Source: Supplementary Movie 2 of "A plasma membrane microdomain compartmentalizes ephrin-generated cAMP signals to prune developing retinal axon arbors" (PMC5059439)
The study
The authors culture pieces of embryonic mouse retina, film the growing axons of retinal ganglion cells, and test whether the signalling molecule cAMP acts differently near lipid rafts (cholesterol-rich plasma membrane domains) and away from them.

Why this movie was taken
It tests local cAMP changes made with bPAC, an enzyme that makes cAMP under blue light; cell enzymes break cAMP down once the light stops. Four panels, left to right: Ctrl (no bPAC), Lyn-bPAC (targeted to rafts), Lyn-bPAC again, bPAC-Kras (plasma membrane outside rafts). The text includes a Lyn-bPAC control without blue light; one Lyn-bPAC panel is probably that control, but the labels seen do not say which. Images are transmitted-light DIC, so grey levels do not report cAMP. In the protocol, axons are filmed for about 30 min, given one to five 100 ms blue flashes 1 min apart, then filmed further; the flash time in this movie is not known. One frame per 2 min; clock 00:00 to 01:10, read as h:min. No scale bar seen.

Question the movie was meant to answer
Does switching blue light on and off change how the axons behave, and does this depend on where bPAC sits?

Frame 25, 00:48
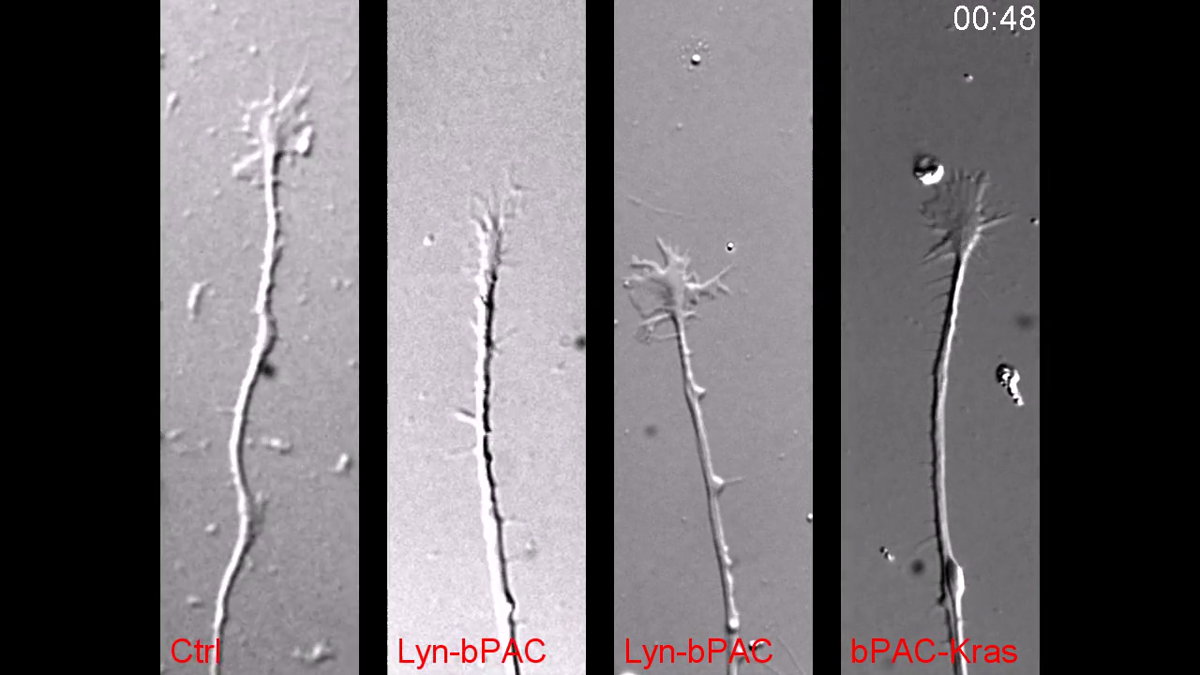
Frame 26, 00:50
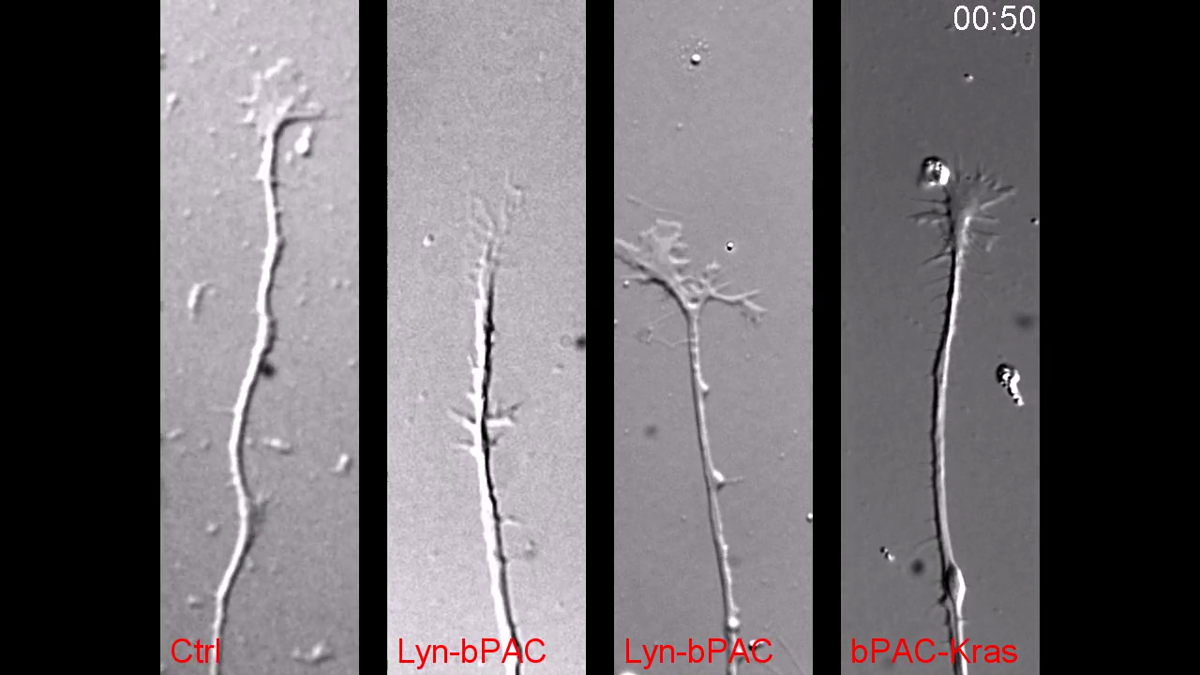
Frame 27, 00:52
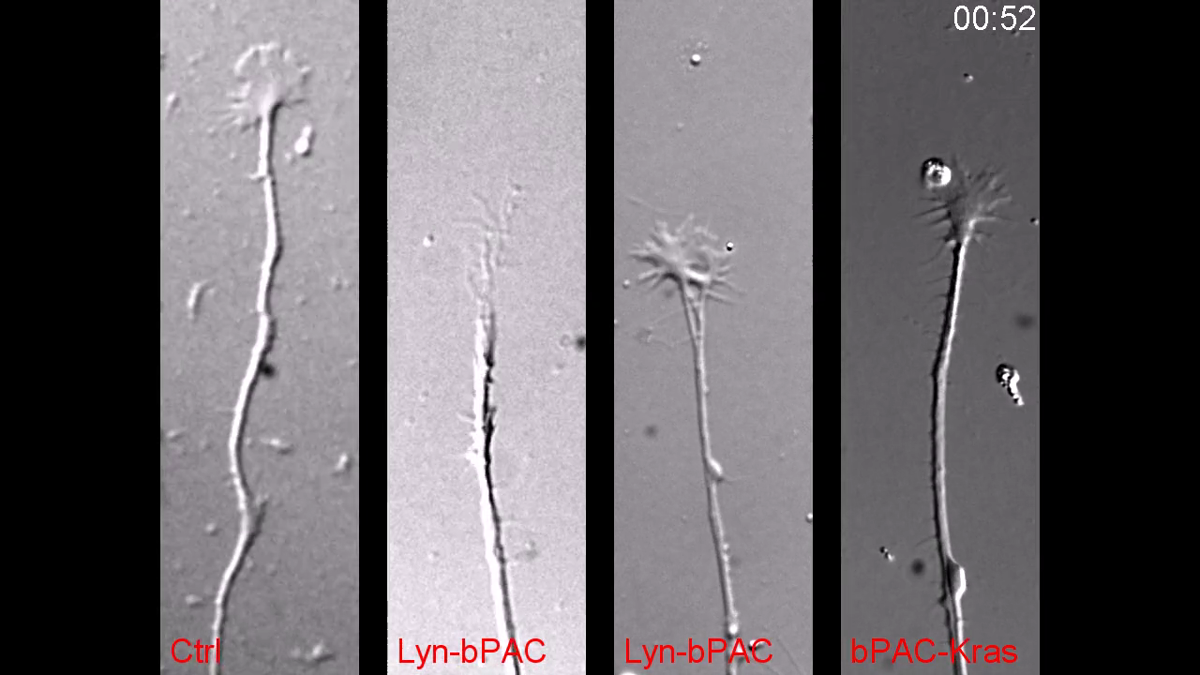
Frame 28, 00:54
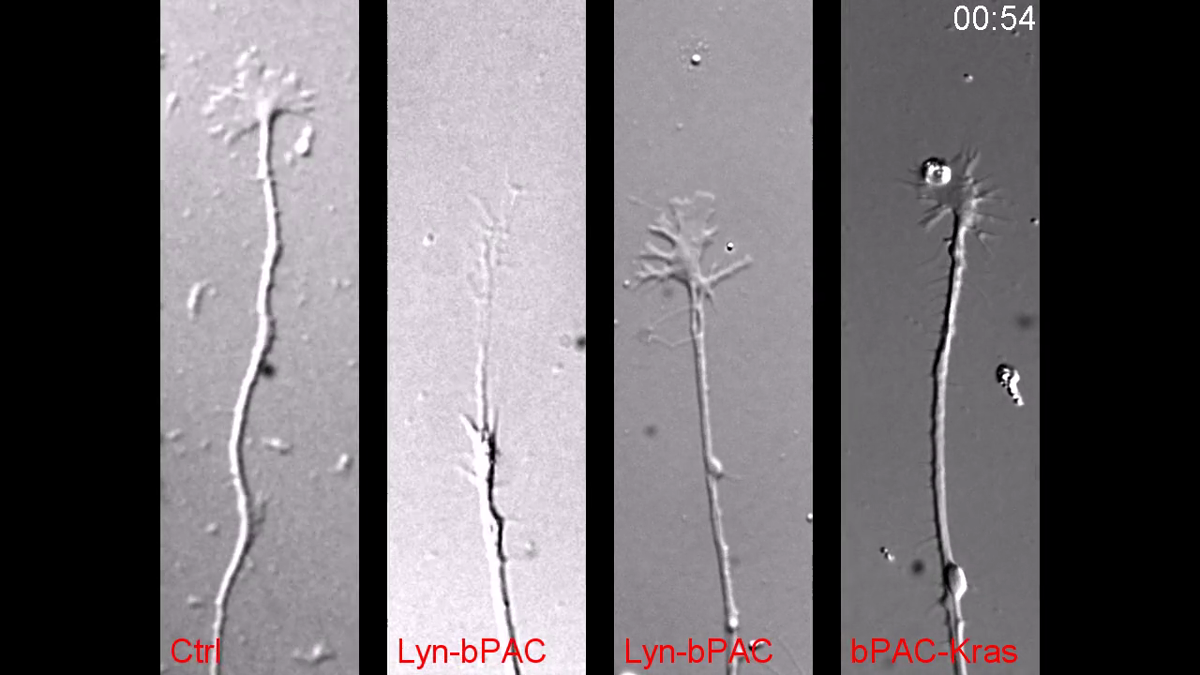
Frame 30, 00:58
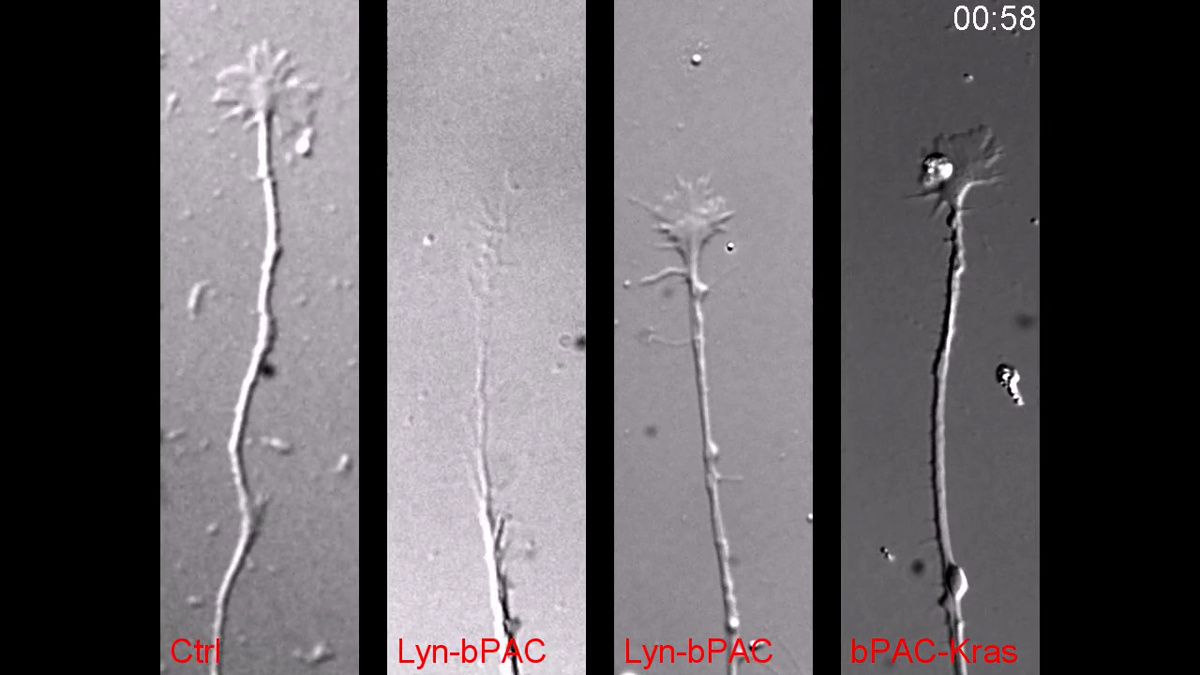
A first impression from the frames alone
The bPAC-Kras growth cone appears to capture a settled particle, draw it to its neck and carry it forward. The notes treat this body as debris and stop there. After settling it stays still from about 00:40 to 00:46. It shifts slightly as the cone reaches it (00:48-00:54), moves sideways to the base of the cone between 01:00 and 01:02, then goes forward with the neck to 01:10. It also changes from a round body to a stretched or two-lobed one. A body already at rest that starts moving only after contact, and then advances with the neck, suggests adhesion and pulling by the cone. In bead assays, bound particles ride rearward actin flow to the central domain, and this could be an accidental version of that. If so, it shows that this cone can still exert traction about 25 minutes after its light period. Uptake of cell debris is possible but not shown.

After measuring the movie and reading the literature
Growing nerve tip picks up settled debris
In one filmed mouse retinal axon, a loose body that had landed ahead of the growing tip stayed still until the tip reached it, then shifted toward the axon and moved forward at the base of the tip, as expected if it stuck there by accident.

The limits come first. This is one body on one axon, filmed in DIC every 2 min. Nothing in the files can separate surface sticking from pushing or engulfment. The movement itself is real; its cause is inferred.

A blurred body falls in during frames 18-20 and is on the glass by 00:40. For 8 min it moves about 1 px, while three fixed references stay within about half a pixel. The cone front arrives in frames 25-26, and at frame 26 the body jumps 7 px toward the axon and its shading changes. It then stays near that place for about 10 min, creeping 12 px forward while the front advances 50 px. Between 01:00 and 01:02 it steps about 15 px toward the axon, of which about half is lost again by 01:06. Over the last 8 min it moves forward 26 px; the axon ridge tip and the cone front each move 16 px. So it accompanies the neck without exact lock-step.

Timing ties the movement to contact, and the direction of both main steps favours sticking over pushing. I put attachment and carriage at about 75%. The partial reversal, the imperfect match to the neck, and the Ctrl panel, where debris met by the cone did not move, all count against a stronger claim. That is 1 of 2 clear encounters in this movie. The Ctrl debris may simply have been fixed more firmly. Movie 1 gave no second case in the frames viewed, and Movie 3 is not testable.

The proposed mechanism, riding rearward actin flow, is not supported as the main motion. Beads coupled to that flow move about 0.12 um/s toward the central domain. Here the body made no sustained rearward movement: from contact to the end it advanced about half as far as the cone (36 versus 72 px), so the cone grew past it until it lay at the base. A brief flow-driven step between frames is possible. Forward carriage fits the known bulk advance of the distal axon and cone centre.

The paper prints the before and after states in Fig. 6e without comment; Supplementary Fig. 6 shows only HEK293 cells. It already reports that bPAC-Kras axons keep growing after light, so continued traction adds no news about cAMP. The nearest opened paper is the Aplysia bead study. What remains is a single chance example of ordinary growth-cone attachment to debris.

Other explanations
1) Passive entrainment or pushing of a weakly held body, no specific adhesion: about 16%. For: forward motion only after the neck arrives; sideways step partly reverses. Against: both main sideways steps are toward the axon.
2) Engulfment: about 5%, cannot be tested in DIC. For: elongated, two-lobed look from frame 33. Against: apparent area roughly kept and still bright beside the axon, though that area includes some axon.
3) Fluid flow or free drift: about 2%. For: bodies do fall in during frames 18-21 and 33-36. Against: still for 8 min before contact; fixed references.
4) Registration artefact: about 1%. Against: three fixed references.
5) Rearward-flow coupling: a sub-case of attachment; no sustained rearward movement seen.

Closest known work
Nearest: PMC3765355 (opened): apCAM-coated beads on Aplysia growth cones couple to rearward actin flow (0.12 um/s) and move to the central domain. Same: an object bound to a cone ends centrally. Differs: defined beads with rearward movement; here a chance body with no sustained rearward movement.
PMC6946565 (opened): N-cadherin beads on mouse neuron growth cones move rearward; Fc-only beads seldom escape the trap.
PMC5544698 (opened): distal axon and cone centre move forward in bulk; its introduction mentions beads bound to the axon moving too. Fits the forward carriage.
PMC5299216 (opened): poly-d-lysine beads on fibroblast lamellipodia move rearward.
Bray 1970 is cited in PMC5544698; not opened, so a lead only.
Searches for debris uptake by growth cones found nothing close.
Left as new: only the chance example, an uncoated natural body on a freely growing mouse retinal axon.

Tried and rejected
Drift: rejected. No-light Lyn-bPAC bulge, frames 17-21: no body seen arriving; more likely a thickening of the axon, so not counted as a second capture. Ctrl debris: cone reaches it by eye, no displacement; counts against 'contact is enough', unless it was firmly stuck. Second body landing by the bPAC-Kras axon, frames 33-36: no time left to test. Centroid tracking after frame 31: contaminated by the axon, replaced by dark-cap tracking, which reduced the sideways step from about 20 to 15 px and exposed its partial reversal. Neck position, first judged by eye, now measured, still uncertain where the body overlaps the axon.

